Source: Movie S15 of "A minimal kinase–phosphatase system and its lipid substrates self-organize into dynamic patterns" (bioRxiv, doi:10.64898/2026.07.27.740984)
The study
The authors put two purified Legionella enzymes, the PI 3-kinase MavQ and the PI 3-phosphatase SidP, on supported lipid bilayers on glass, add ATP, and film how the proteins and the membrane lipids are distributed over time. There are no cells.

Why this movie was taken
It is a control using a labelled lipid that is not a substrate of either enzyme. Left panel (orange): MavQ, 20 nM, of which 25% is mEGFP-MavQ. Right panel (blue): the same field, ATTO 647N PE, a fluorescent lipid in the bilayer. SidP (2 µM) is present but unlabelled. The bilayer is 95% DOPC and 5% PI, plus 0.01% ATTO 647N PE. ATP was added just before imaging. Confocal; the printed clock runs from 0 to 180 min over 91 frames, so about 2 min per frame. Scale bar 50 µm.

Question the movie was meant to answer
How is MavQ distributed on the membrane over time, and does the distribution of a non-substrate lipid bear any relation to it?

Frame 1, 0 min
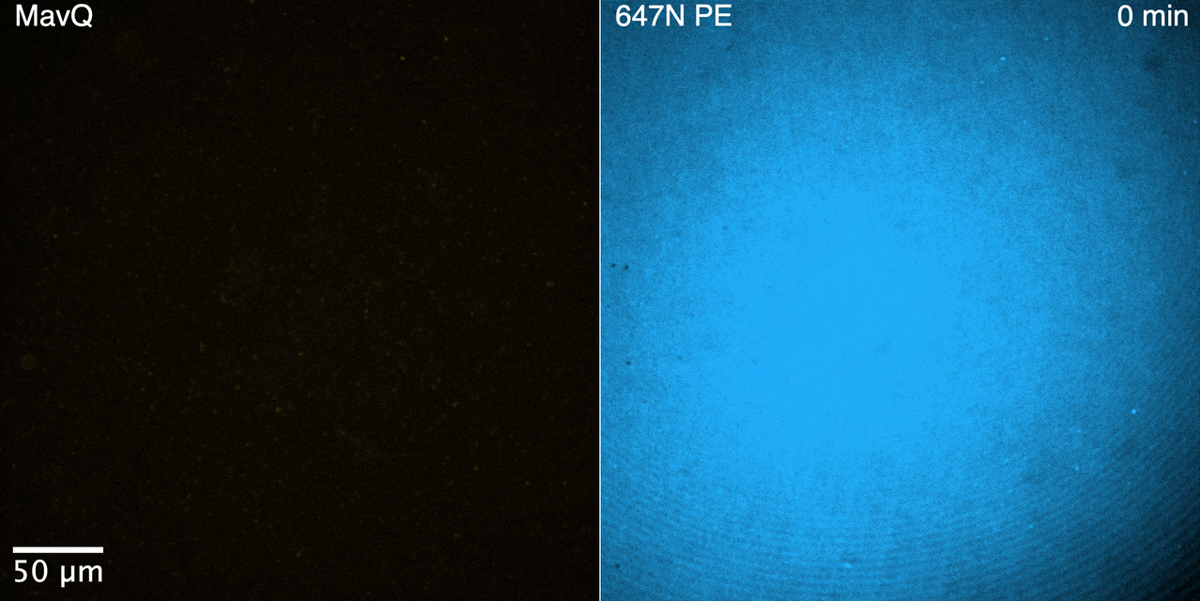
Two bacterial enzymes act on the same lipid in opposite directions here, on a fluid bilayer without cells. MavQ uses ATP to phosphorylate PI at the 3-position, making PI3P, and SidP, present in 100-fold excess but unseen, removes that phosphate. Legionella delivers such effectors into host cells, where they rewrite phosphoinositide identity on membranes. In earlier work, MavQ was reported to bind PI3P, its own product, so kinase arriving on the membrane could recruit more kinase. Such feedback, opposed by a phosphatase and coupled to diffusion, can in principle break a uniform membrane into kinase-rich and kinase-poor regions. The labelled PE is a substrate of neither enzyme, so any pattern it showed could not be its own conversion; it would have to come from something physical, such as crowding or exclusion by bound protein.

At ATP addition, MavQ is still almost entirely off the membrane: its signal is near background, with only scattered faint specks, probably small aggregates or membrane defects. Little PI3P has presumably accumulated. The PE forms a continuous sheet with no domains, so the bilayer looks intact. Its broad bright centre is probably uneven illumination, and near-saturation there could hide small changes in lipid density.

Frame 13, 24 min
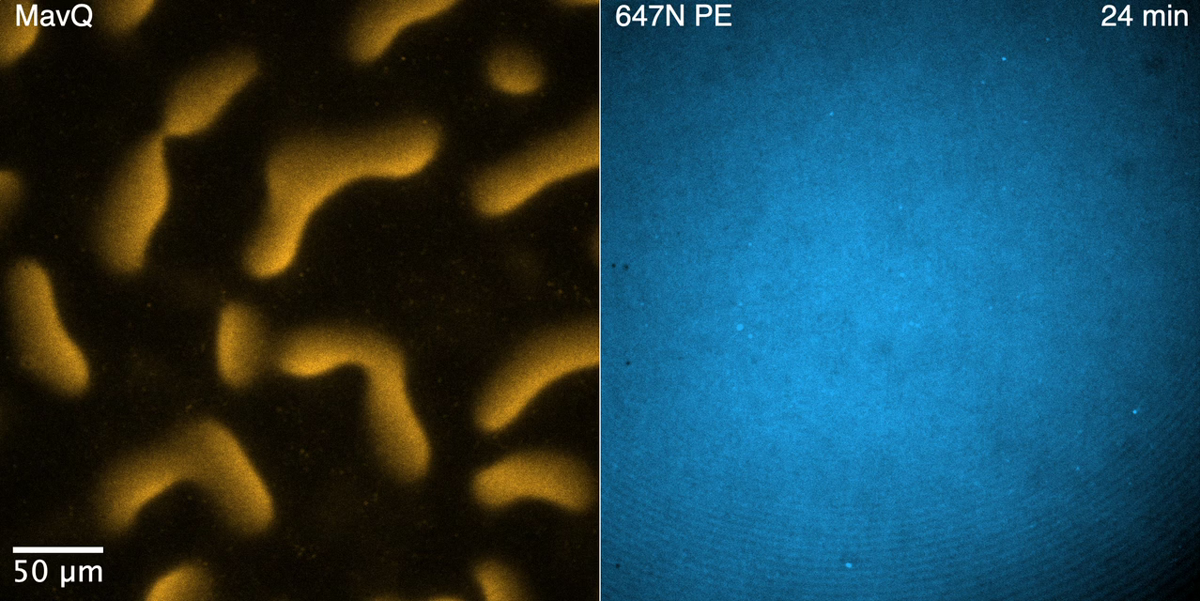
MavQ has broken the uniform membrane into moving kinase-rich zones, probably through product-driven recruitment opposed by delayed PI3P removal. Its signal first rose evenly about twofold at 2 min and fell back by 4 min to faint speckled patches: perhaps a first membrane-wide round of binding and clearance, though enzyme not yet mixed in would look similar. Broad, irregular zones at 6 min gave way to discs by 8 min, several already hollow: MavQ spread outward with a diffuse leading edge while it left the centre behind a sharp one. By 12 min the expanding rings had merged into a network rather than passing through each other, which suggests the membrane just behind a front cannot immediately recruit kinase again. The network then broke into brighter, separate curved bands by 16 min, which keep rearranging. Many still have one sharp and one diffuse side, as expected of travelling wave segments. SidP probably clears the rear, though local loss of PI or soluble MavQ could contribute.

The PE stays continuous but is not indifferent. It is about 2% dimmer under the early rings and 3–4% dimmer under the dense bands, and it recovers where MavQ leaves, so dense protein probably crowds some lipid aside. Its larger early dimming came almost wholly by 6 min and then stopped, too abruptly for steady bleaching alone.

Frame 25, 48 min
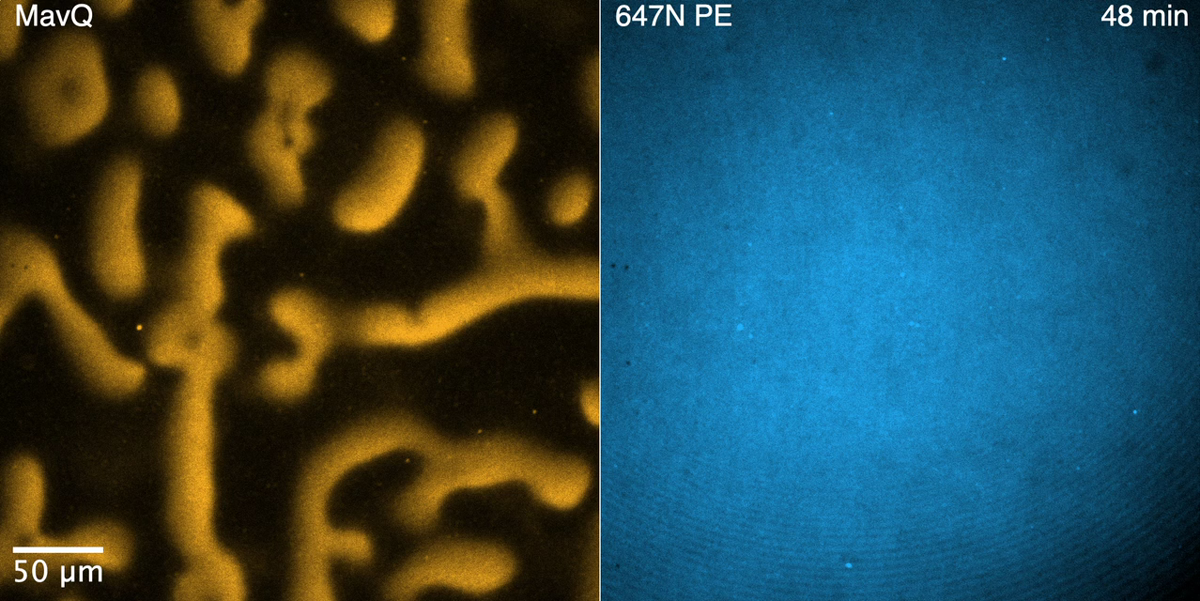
MavQ keeps its zones moving while it remodels them: they travel, fuse, break and regenerate, so this looks like a sustained active pattern, not domains coarsening to rest. The long upright band in the middle moves steadily sideways at about 4–5 µm/min, its diffuse edge generally leading. At that speed a band crosses its own width in roughly 6 min, so MavQ probably binds at the front and leaves at the rear, with little travel of individual molecules.

Where bands met they joined, as in the branched network at 40 min, which had split again by 42 min. Others broke from within: a slit opened in one band by 36 min and left two segments by 44 min. Local PI3P loss by SidP probably triggers this, though MavQ or PI depletion could too. By 48 min MavQ occupies more membrane, in more irregular shapes, many with less clear polarity.

The PE carries a faint negative of these bands: it dims by about 3–4% where MavQ arrives and recovers as much where it leaves. The dip is graded with MavQ density and similar at front and rear, so PE probably re-equilibrates within one interval rather than being swept along. Steric exclusion would do this; transport down a protein gradient could contribute. MinDE waves likewise move a membrane-anchored protein without a specific interaction (PMC6158289).

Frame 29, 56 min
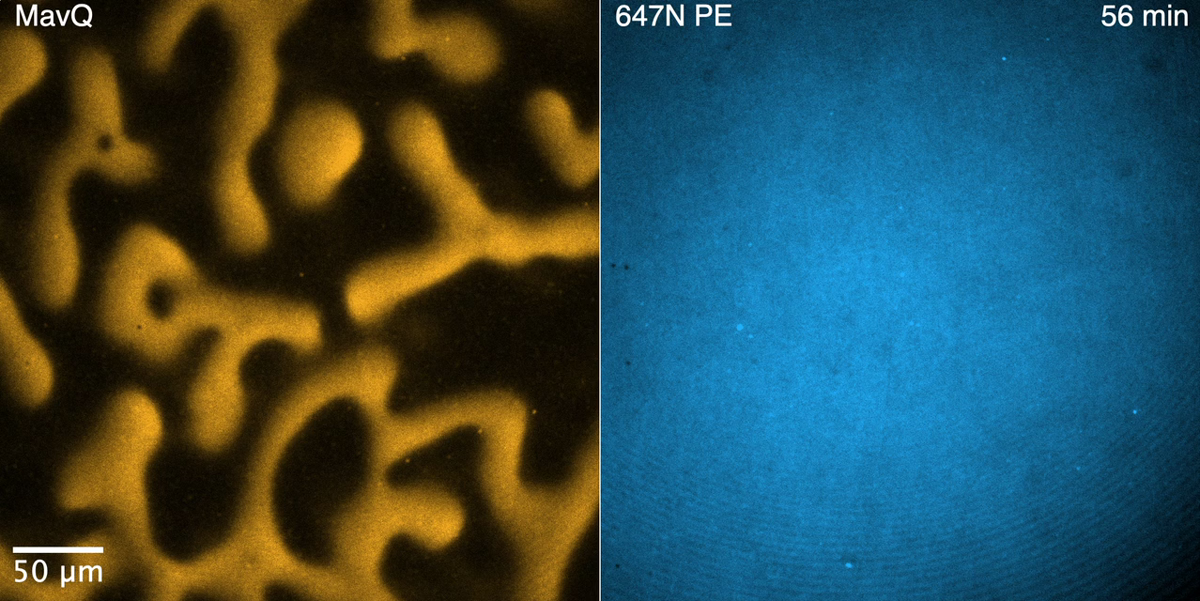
MavQ keeps cycling through joining, failure and regrowth, so a connected zone is no more permanent than an isolated one. The long upright band had a dim spot at a junction at 48 min and was cut there by 50 min, so local kinase loss seems to come before the break. Its upper piece joined the neighbouring band through a bridge by 52–54 min, but the bridge had severed by 56 min, leaving two ends with fairly sharp margins. A contact probably lets product-driven recruitment spread across it, until SidP, or shortage of MavQ or PI, tips a weak point into release.

Dark holes also arise when MavQ closes around bare membrane: a hooked zone curled into a ring by 56 min, so not every hole reports collapse from within.

The large lower arc, now a closed loop, still advances outward at roughly 4 µm/min, diffuse edge outside and sharp edge inside, so front-and-rear turnover persists. The PE again dims by 3–4% along newly occupied bands, the loop's outer wall among them, and recovers where bands left, so its exclusion is reversible.

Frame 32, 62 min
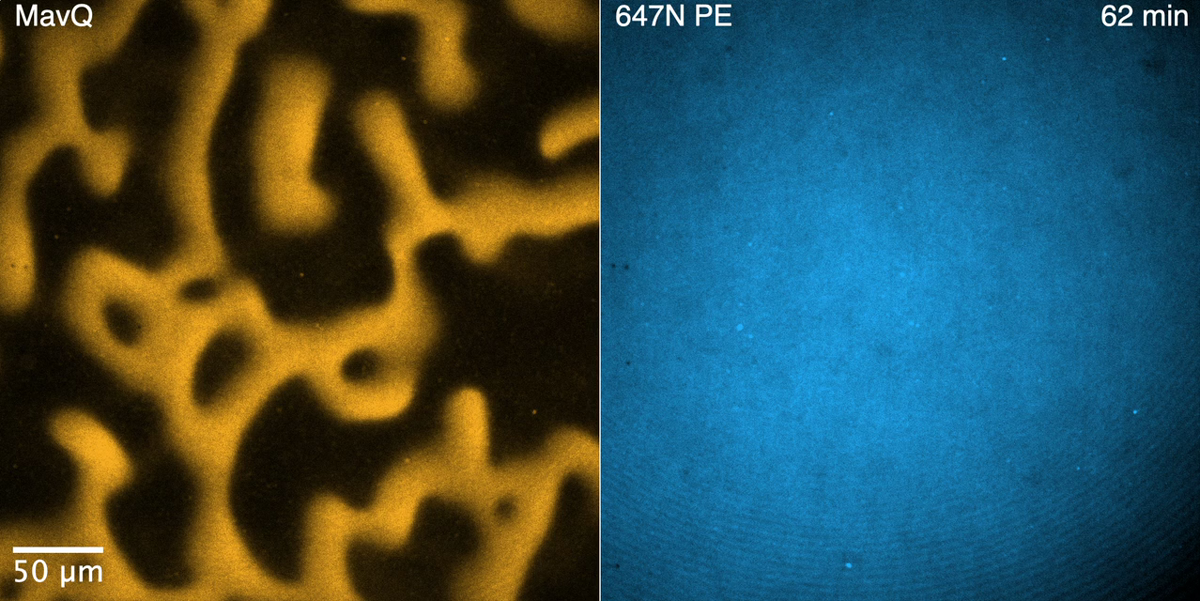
MavQ has joined several zones into a branched, multi-looped network while opening other loops, so linking and severing still run side by side. The big lower loop's diffuse outer front spread into bare membrane and, by 58 min, connected the ringed zone with the branch to its right. The gap of roughly 20 µm closed within 2 min, about what two approaching fronts would cover. The ringed zone's sharp end instead retreated, suggesting that recruitment at leading edges makes the connections.

The same loop lost its right wall by 58 min and an outer arm by 60 min. The remaining hook curled shut around bare membrane by 62 min, as a neighbouring long band fused into the network.

A dim spot inside the isolated upright zone at 60 min refilled by 62 min, so local kinase loss need not lead to a break. Rebinding probably outpaced PI3P removal there. Newly occupied membrane loses about 3.5% of its PE signal and newly cleared membrane regains as much within these 6 min, so lipid is displaced weakly but quickly as the network is rewired.

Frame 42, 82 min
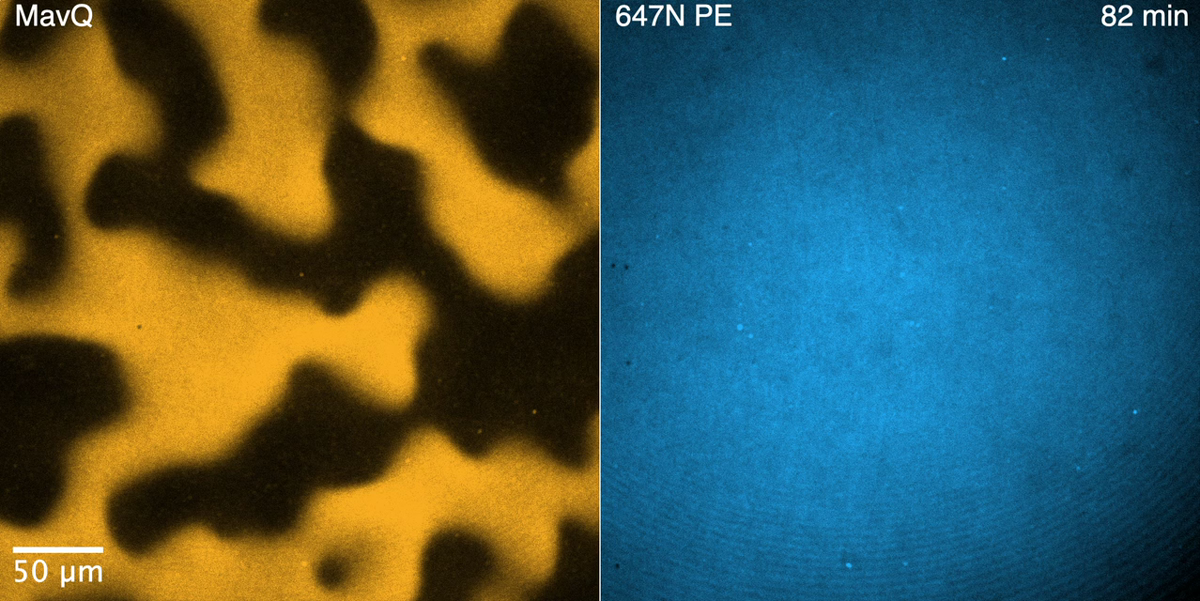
MavQ is shifting from narrow travelling bands toward broad occupied domains: its zones widen, fill in and leave bare membrane mainly as corridors and pockets. The balance has probably moved from prompt clearance behind a front toward sustained recruitment. Accumulated PI3P, continued MavQ loading or weakening SidP activity could each do this, and the movie cannot separate them.

The central loops closed by inward refilling: the slit was gone by 68 min and the right-hand ring's hole by 72 min. A bare inlet then became enclosed by 74–76 min, dimmed to a shallow spot by 78 and was filled by 82. The isolated upright zone joined its neighbour by 72 min and was a solid block by 78. The merged central body is now up to about 85 µm across, against roughly 30 µm for earlier bands.

Clearance still operates locally: a neck broke by 66 min, and the block's bridge to the right failed by 82. The PE stays about 3% dimmer under membrane that has become occupied and recovers by 3–4% where MavQ left. Lasting occupancy is therefore not needed to build the deficit, and it does not obviously deepen it.

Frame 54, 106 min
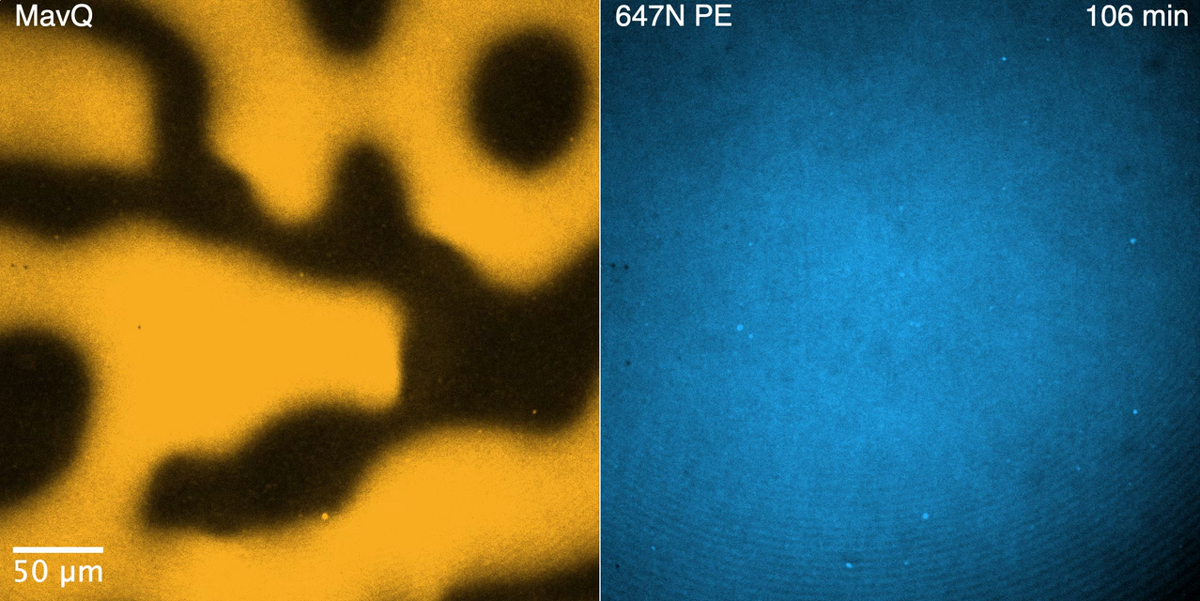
MavQ now holds a few large domains in nearly fixed places, and the main activity has moved to their margins. Early on the layout still changed: by 86 min the link from the upper-left zone to the central body was cut, while the bridge that failed at 82 min had re-formed, and it then persisted. The enclosed bare pocket at upper right rounded up and shrank from about 90 to 74 µm across between 86 and 106 min, so binding slowly outpaces release along its rim.

Release continues as sharp, retreating segments that travel along otherwise diffuse margins. On both hanging lobes one passes from the right side, around the tip, to the left; on the central body it moves from top to end face. That tip crept forward until about 94 min, then retreated roughly 2–3 µm/min. Probably PI3P removal spreads along the edge while MavQ reloads behind it.

MavQ brightens, consistent with continued loading, though near-saturation hides interior gradients. The PE, averaged over this interval, dims by about 3% where domains advanced and brightens by about as much where the clearing segments passed, so weak exclusion continues at the moving margins.

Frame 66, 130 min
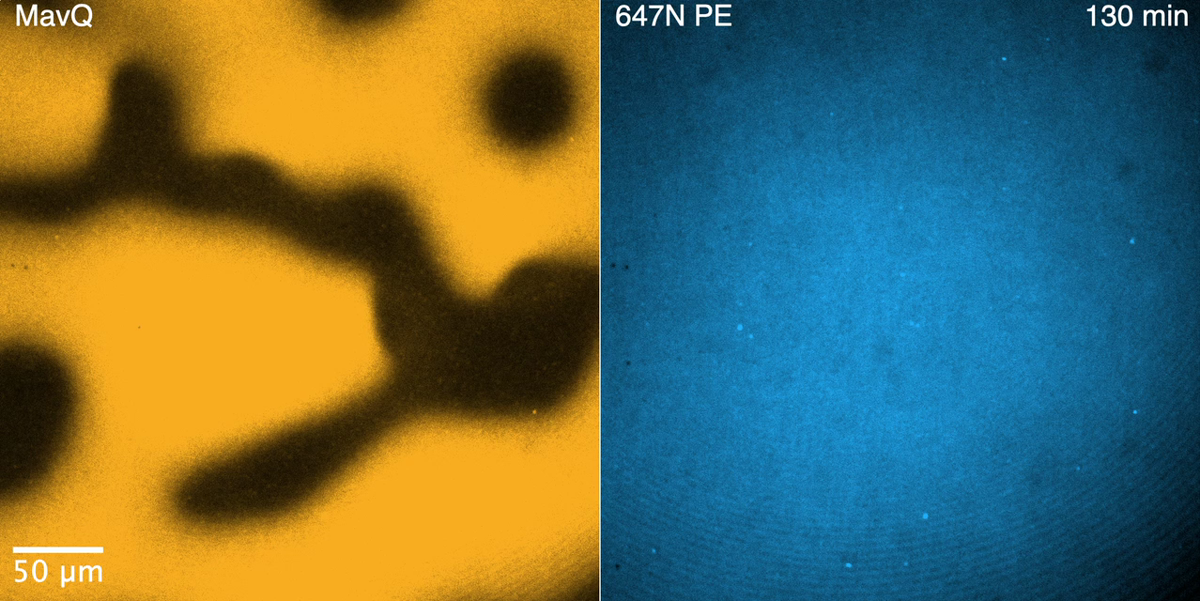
MavQ domains keep gaining ground overall, while release recurs as waves running along their margins. On the central body, the sharp clearing segment passed from the end face to the underside and faded by 122 min as a diffuse tip regrew. By 126 min a new segment had cut the tip, which has since retreated about 2 µm/min. The previous segment reached this end face at about 96–98 min, so recurrence at one site after roughly 30 min suggests a cycle: MavQ reloads until PI3P removal, presumably by SidP, can take over again. The hanging lobes repeat their right-to-left passage, and the left one has been eroded almost flat. The upper-left zone's segment runs the opposite way around its domain, so direction is probably set by local history.

Diffuse edges meanwhile closed the top of the upper-left corridor by 126 min, and bare membrane at the lower right filled. The enclosed pocket kept shrinking at a similar pace, from about 74 to 56 µm across. The PE again moves opposite to MavQ, about 2% down where membrane filled and nearly 4% up where it cleared.

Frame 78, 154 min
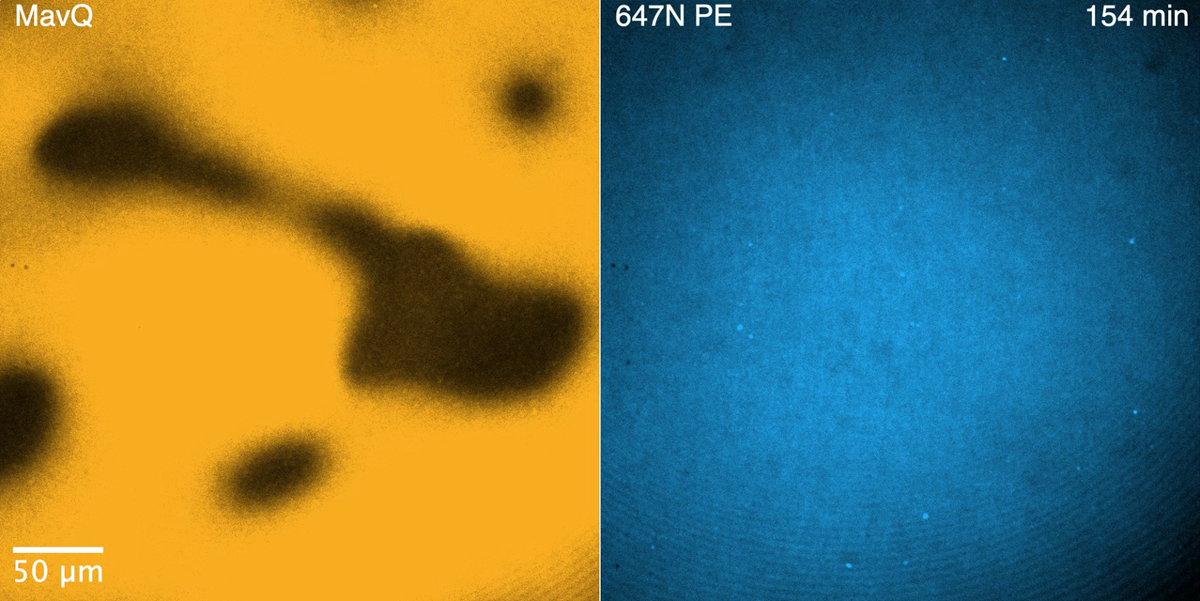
MavQ has become the nearly continuous phase, leaving bare membrane as separate islands. Diffuse fronts pinched off the lower inlet by 142 min and closed the corridor at the left edge by 146, joining the upper-left and central domains there; a partly filled neck now spans the remaining corridor. The detached inlet and enclosed pocket keep shrinking (the pocket from about 56 to 29 µm across, faster than before), with diffuse rims and no visible clearing segment. PI3P probably spreads in from every side faster than SidP can remove it.

Clearing waves persist around the larger islands. The sharp segment slid down the central body's end face to its lower corner, as in the previous cycle, while diffuse regrowth followed above. Another scalloped the upper margin leftward at roughly 2–2.5 µm/min, erasing the hanging lobe, and a third pushed into the upper-left zone. SidP therefore probably remains active, so net filling need not mean its failure. The PE, averaged over the interval, falls by about 2% where MavQ filled and rises by 3–4% where it cleared, so it is still weakly displaced.

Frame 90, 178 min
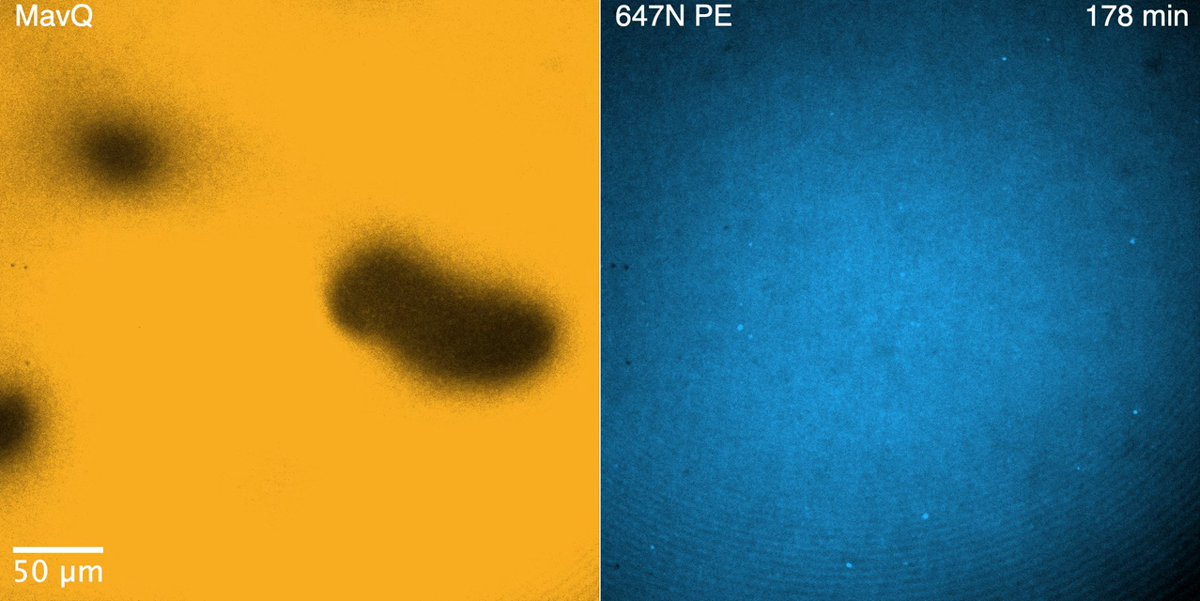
MavQ is erasing the last bare membrane, and the small islands go first. The enclosed pocket was a faint spot by 162 min and gone by 170; the detached inlet followed by 174–178. Both ended by brightening throughout as well as contracting, as expected once diffuse rims overlap. PI3P probably then reaches the centre faster than SidP can clear it, suggesting a minimum size for a bare island. The corridor's neck filled by about 166 min, and the upper-left island lost its sharp end and shrank to a blurred spot.

Clearance survives visibly only at the largest island. Its older sharp segments blurred by 162 min, but a new one formed on the central body's end face by 166 and slid about 2 µm/min toward the lower corner while diffuse filling followed above. This third passage supports a recurring cycle and some remaining SidP activity.

The PE lost about 2% of its signal where MavQ filled the membrane. From the first rings to this filling it has mirrored MavQ weakly and in the negative, although each single frame looks featureless by eye.

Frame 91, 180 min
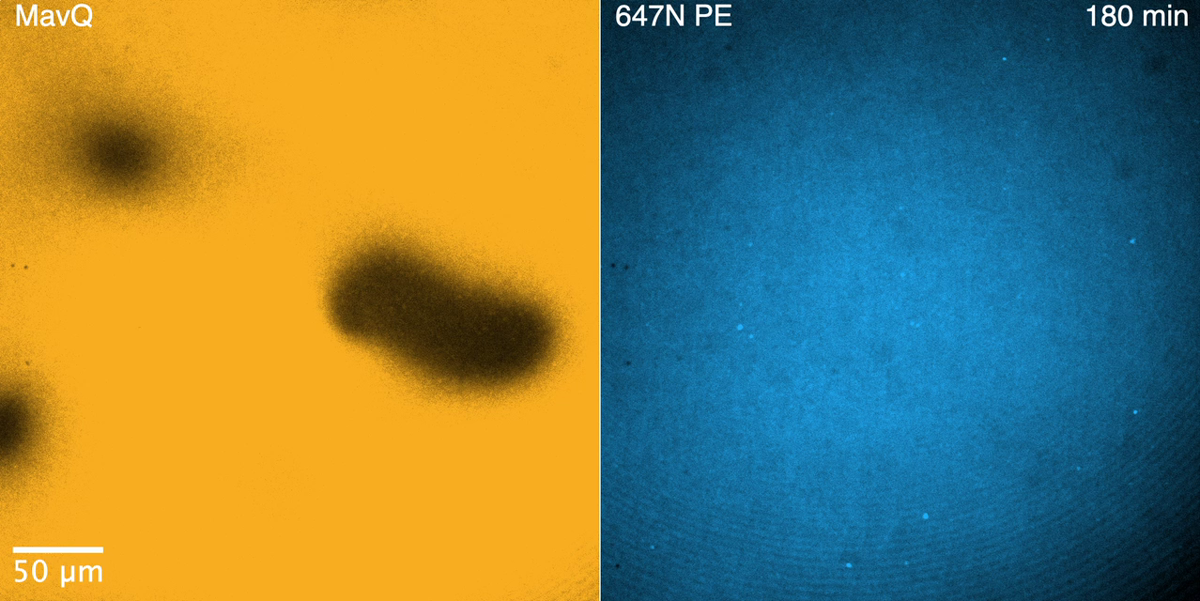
MavQ barely changes its distribution in these last two minutes, continuing only its slow inward filling. The upper-left island is slightly smaller and fainter with a diffuse rim all round, as expected if PI3P spreads in from every side and recruits kinase. The largest island still has its sharper margin only at the lower-left corner, next to the central body. That margin has hardly advanced, so the clearing wave has probably slowed or is fading there, as earlier passages did, though one interval is too short to tell.

The movie therefore ends before MavQ covers the whole field. It cannot show whether the last large island would close or launch another clearing cycle.

The PE remains continuous across occupied and bare membrane, and two minutes are too short to measure a change. Over the whole movie it has been a few per cent dimmer under MavQ. The pattern is thus best explained by local PI3P turnover and kinase binding, with mild displacement of a bystander lipid as a consequence. This control does not show where PI or PI3P lies, nor by what physical route PE is displaced.

